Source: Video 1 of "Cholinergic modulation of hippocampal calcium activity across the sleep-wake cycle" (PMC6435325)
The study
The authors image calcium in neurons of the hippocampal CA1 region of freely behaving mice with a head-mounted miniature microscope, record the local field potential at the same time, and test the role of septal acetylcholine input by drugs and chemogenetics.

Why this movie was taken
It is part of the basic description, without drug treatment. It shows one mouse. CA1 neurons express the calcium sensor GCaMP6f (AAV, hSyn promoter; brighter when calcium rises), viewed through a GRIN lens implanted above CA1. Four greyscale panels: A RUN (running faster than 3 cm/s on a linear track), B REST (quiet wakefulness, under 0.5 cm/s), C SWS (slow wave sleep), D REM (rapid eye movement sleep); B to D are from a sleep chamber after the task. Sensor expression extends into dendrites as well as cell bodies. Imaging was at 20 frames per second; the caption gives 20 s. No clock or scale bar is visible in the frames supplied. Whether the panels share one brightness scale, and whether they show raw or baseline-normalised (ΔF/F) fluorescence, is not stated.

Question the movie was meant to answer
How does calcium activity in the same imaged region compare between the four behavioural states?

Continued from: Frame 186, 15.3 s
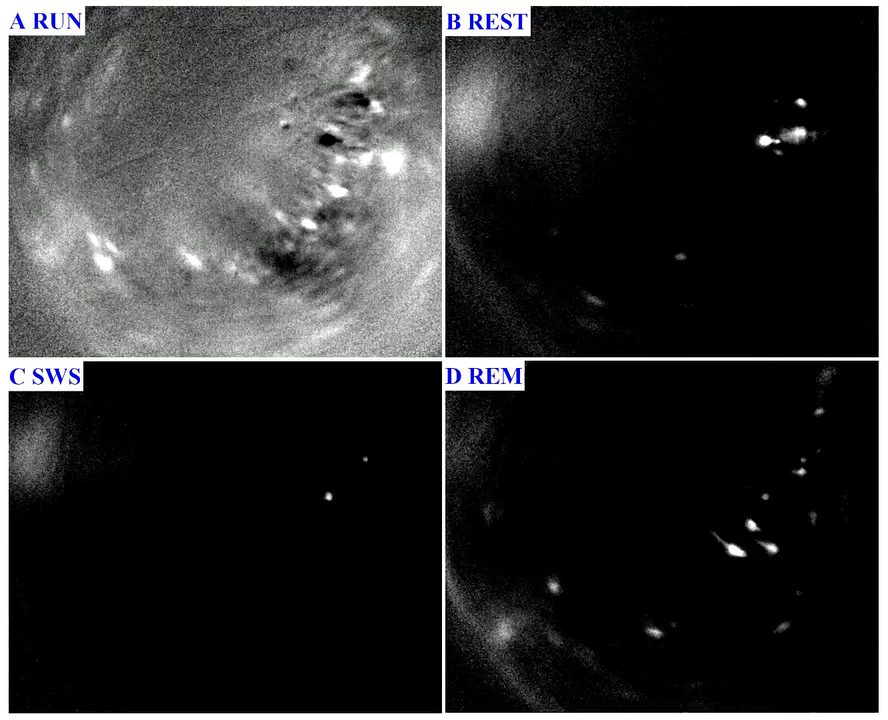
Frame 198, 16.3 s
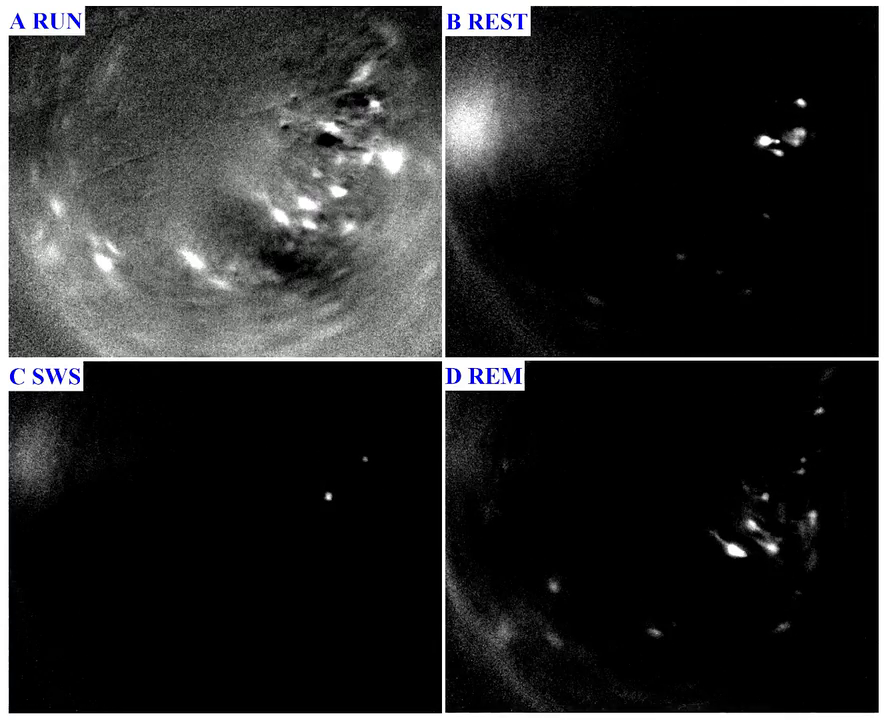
CA1 during running turns its scattered onsets into a dense local group, supporting shared drive over coincidence. In RUN, a new soma lights up among the sustained ones by 15.6 s and strengthens, its neighbour brightens with it, and another joins nearer the field's edge. A far-edge soma and an elongated cell beside the isolated one follow. When the haze drops after 16.0 s, the new central soma and its neighbour hold, so their signal is not added background, whereas the far-edge soma weakens. One soma below the holes appears and fades within a second, so firing durations differ.

In REM, activity contracts toward the process-bearing cells as distant somata dim. A far-edge soma beyond them climbs slowly from about 15.4 s, and between 16.0 and 16.3 s fine branches brighten around the process-bearing cells, probably a local burst spreading into dendrites.

In REST, the linked group dims, then a small cell beside it brightens by 16.1 s. The edge patch strengthens slightly while distant cells show only faint flecks, perhaps out-of-focus tissue activity. SWS recruits nothing, and its own edge patch holds.

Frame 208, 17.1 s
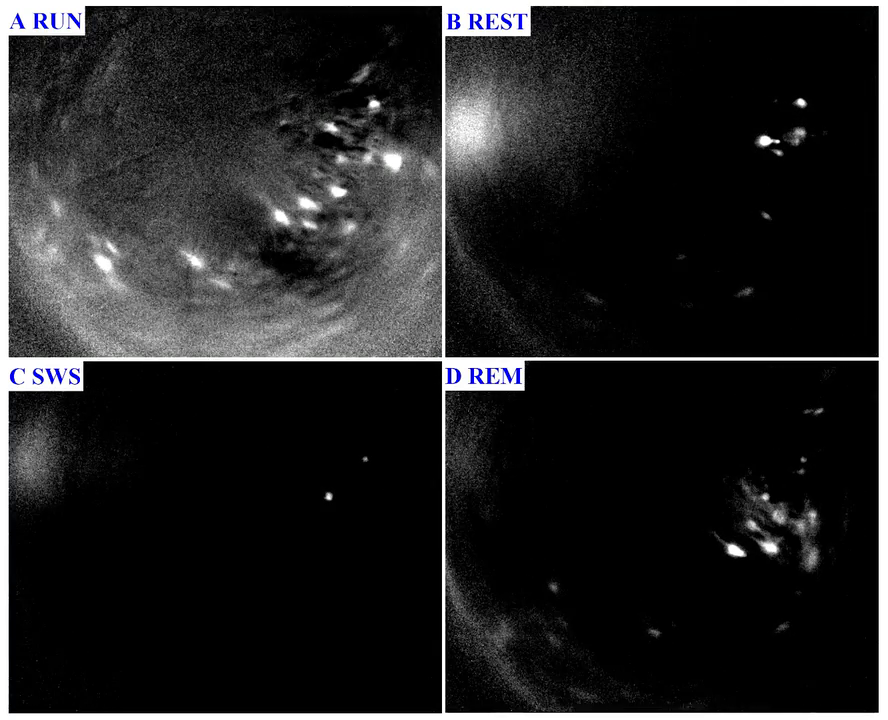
CA1 in REM builds its local burst into the densest patch of activity seen there so far, while cells elsewhere fade. Over about 0.8 s, feathery signal spreads above the process-bearing cells, the cell that earlier showed the thick tapering process brightens again, and the far-edge group thickens, nearly joining them. The cell with the second process stays bright but gains nothing, as its process starts to fade. Such a gradual climb suggests repeated spiking in several neighbours and their dendrites more than one synchronous discharge. Distant somata dim and the peripheral haze does not rise with the burst, so the drive looks local, although out-of-focus cells could contribute to the diffuse part.

In REST, two separate somata well away from the persistent pair brighten by 16.5 s and hold, while diffuse signal in the linked group clears. Their joint onset hints at a small shared event.

In RUN, the haze falls by 17.1 s, yet the sustained somata hold; a faint soma above them fades, and the isolated one weakens slightly. SWS remains unchanged, so its cells again show no recruitment.

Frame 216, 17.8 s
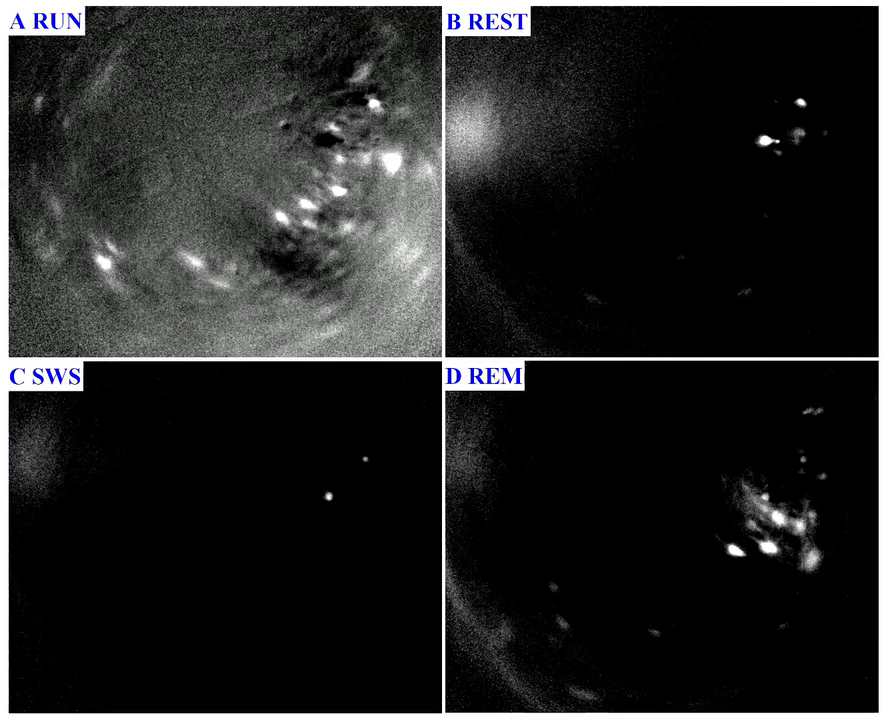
CA1 in REM now resolves its dense burst into individual neurons: two neighbouring somata inside the feathery patch keep brightening from 17.1 s, and the diffuse far-edge group condenses into a rounded, cell-sized signal. Much of the patch therefore probably came from these cells and their dendrites, as they keep firing. The soma with the second, thin process stays bright while that process fades almost completely by 17.8 s, perhaps because calcium clears faster from the thin dendrite. Far away, one soma dims as its neighbour brightens, and a small cell appears near the upper paired spot, so recruitment is not purely local.

In REST, the two jointly recruited somata fade separately, one by 17.5 s and the other later, suggesting a shared start but different firing durations.

In RUN, the haze dips and then rises by 17.8 s. The isolated soma dims against this rise, so its firing is probably tapering, while a far-edge soma appears and the sustained group largely holds. SWS recruits no soma; its edge patch fades.

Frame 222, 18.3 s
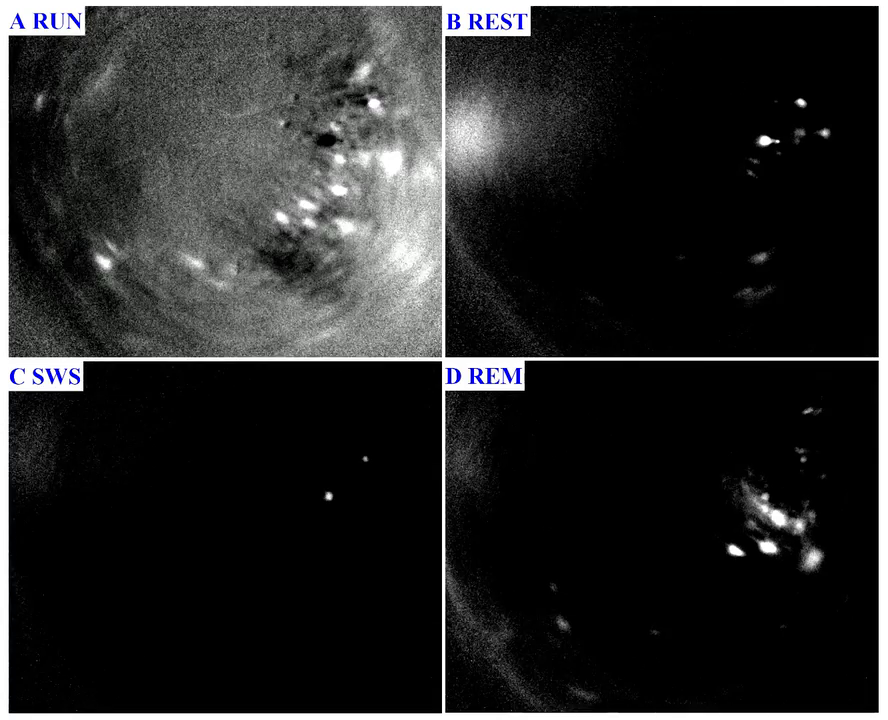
CA1 in quiet rest fires another joint event, faster than the one at 13.6 s. Little happens until 18.0 s, then within about 0.3 s the soma at the outer end of the linked group lights up again, two small spots appear near the lower persistent spot, and two elongated signals brighten well away from them, as the edge patch recovers a little. Near-simultaneous onset in separate places suggests shared drive; sharp-wave ripples, particularly a train of them, are a good candidate, but no field potential is shown.

In RUN, a soma beside the sustained group brightens steadily, gaining more than its neighbours, so it is probably firing, although local haze adds some signal. The haze rises on that side but falls at the opposite edge, so the background is not one uniform input; tilt or a focus shift could contribute. The isolated soma keeps dimming.

In REM, the feathery patch thins while its somata hold, consistent with faster dendritic clearance, and several distant cells fade. SWS recruits no soma.

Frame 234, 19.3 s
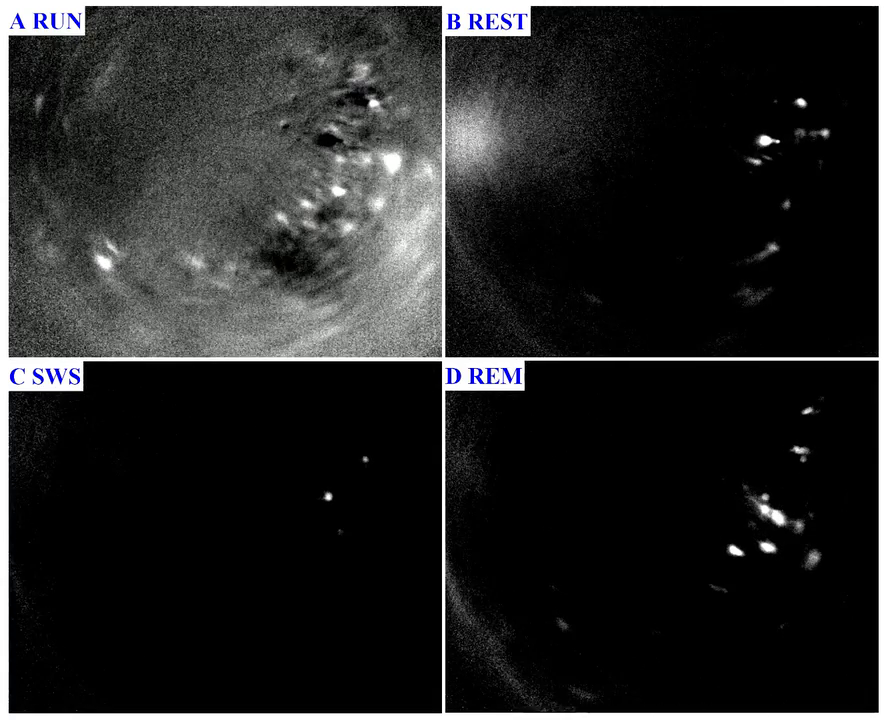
CA1 in quiet rest extends its joint event by recruiting more cells, so a single synchronous discharge no longer explains all of it. In REST, an elongated signal beside the lower persistent spot strengthens from 18.6 s, an isolated soma lights up by 19.1 s, and one of the two distant elongated signals sharpens into a bright end with a tail, perhaps a soma and its dendrite. Closely spaced sharp-wave ripples could produce this stagger.

In REM, the feathery patch and far-edge signal fade as two cell groups beyond the upper paired spot brighten, so activity passes from the local burst to other cells while core somata persist.

In RUN, several sustained somata finally weaken, including the recently brightened one, as the area around them darkens. Falling haze explains part of this, but a nearby soma and the distant pair hold, so some firing is probably tapering. The isolated soma nearly fades.

SWS shows a faint new spot below the pair at 19.3 s, possibly its first recruit since the early burst, but too late to confirm.

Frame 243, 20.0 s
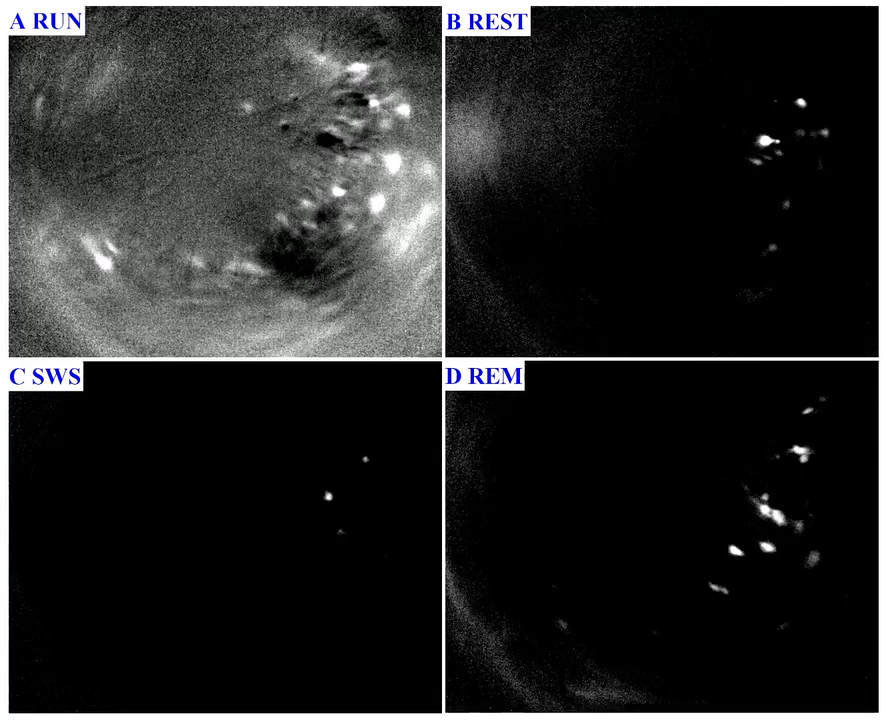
CA1 in running hands activity to a new, widely spread set of cells, while the rest event ends. In RUN, an isolated soma appears between the holes and the field's centre by 19.5 s, then by 19.8 s somata beside the holes and at the sustained group's outer side brighten, as does an elongated signal near the darkened area. The distant pair gains a process-like streak by 20.0 s, probably a dendrite or a neighbour. Somata bordering the darkened area keep dimming, so recruitment is selective.

In REM, the group beside the upper paired spot roughly doubles by 19.8 s and a slender cell brightens by 19.5 s, while core somata fade only slightly. In REST, the distant signals, some already weakening, and the edge patch drop together after 19.8 s, consistent with calcium clearance. The faint SWS spot persists, supporting weak recruitment.

Over 20 s, running and REM turn over continuously, rest comes in episodes and SWS stays sparsest. This matches the expected acetylcholine division, but this movie cannot test the cause, and unknown panel scaling limits comparison of strength.

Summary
CA1 neurons fire in state-dependent groups, and GCaMP6f reports each burst as calcium entering somata and dendrites, then clearing. In running, a large active cluster at 0.0 s breaks up by 7.3 s. Individual somata then take over, many holding for seconds while the shared haze falls and recovers, and a new spread-out set joins by 20.0 s. In REM, activity moves from the initial cluster to process-bearing cells and distant somata (10-13 s), builds into a dense local burst around 17-18 s, and partly passes to other cells by 20.0 s. Quiet rest is episodic: a joint event is ending at 0 s, a small one follows near 2.6 s, one soma lights at about 7 s and then fades slowly until about 15 s, and broader joint events occur near 13.6 s and 18.3 s. Slow wave sleep shows one clear local burst (5.1-5.6 s) and a faint late spot. In other work, hippocampal acetylcholine is high in active waking, raised in REM and low in non-REM sleep (PMC5289927). The study itself reports calcium highest during theta and lowest around sharp-wave ripples, rising only with ripple trains (PMC6435316). Neither acetylcholine nor field potential is shown here.

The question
The movie answers the question partly. Running and REM recruit cells continuously, rest recruits them in episodes, and slow wave sleep hardly at all. Discrete bright spots average about 18 per image in REM, 9 in REST and 3 in SWS; the persistent pair makes up most of the SWS count. At its 13.6-14.3 s event REST briefly reaches about 20, as many as REM, so the REST-REM difference lies mainly in continuity. RUN cannot be counted the same way over its bright haze, but many somata are active throughout. Strength cannot be ranked, because scaling and normalisation are not stated. Most of REST, SWS and REM sits at the black limit of the display, so weak cells and haze there would be hidden. The movie shows only about four new images per second, so the order of faster onsets is lost. One 20 s excerpt per state from one mouse also cannot show that the difference is typical, or that acetylcholine causes it.

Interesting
1. REM and REST light up partly the same places: bright spots in the two panels coincide about three to four times more often than when one panel is shifted. RUN and REM spots coincide no more than expected by chance, although the REM soma with the tapering process (11-15 s) does fall on a sustained RUN soma. Some neurons may be active across rest and REM, while reuse of running cells is unsupported here. Confidence is moderate for REST-REM and low for RUN, since a small tissue offset between track and sleep chamber could hide matches. Registering cells across sessions, including pre-task REM, would test it.

2. One REST soma brightens over about a second, stays near maximum from 8 to 9.6 s, then falls smoothly, to half by about 12.7 s and nearly to nothing by 15.5 s, without rising again in the 13.6 s event. It may fire in a long bout that tapers, independently of the group, and could be an interneuron, since hSyn labels both classes; slow calcium clearance could contribute. The time course is clear; the cause is uncertain. Simultaneous field potential and cell-type-specific labelling would help.

3. Two spots stay bright in REST, SWS and REM but match dark holes in RUN. They could be calcium-loaded or sensor-overexpressing cells, truly suppressed cells, or a subtraction effect, which I favour with moderate confidence. Similar round dark spots appear in the paper's other movies, so such holes are not peculiar to this recording. The holes are black throughout, so their steadiness is no evidence, and the REM spots brighten and dim with their neighbours. Raw fluorescence traces across states, then histology, would separate these.

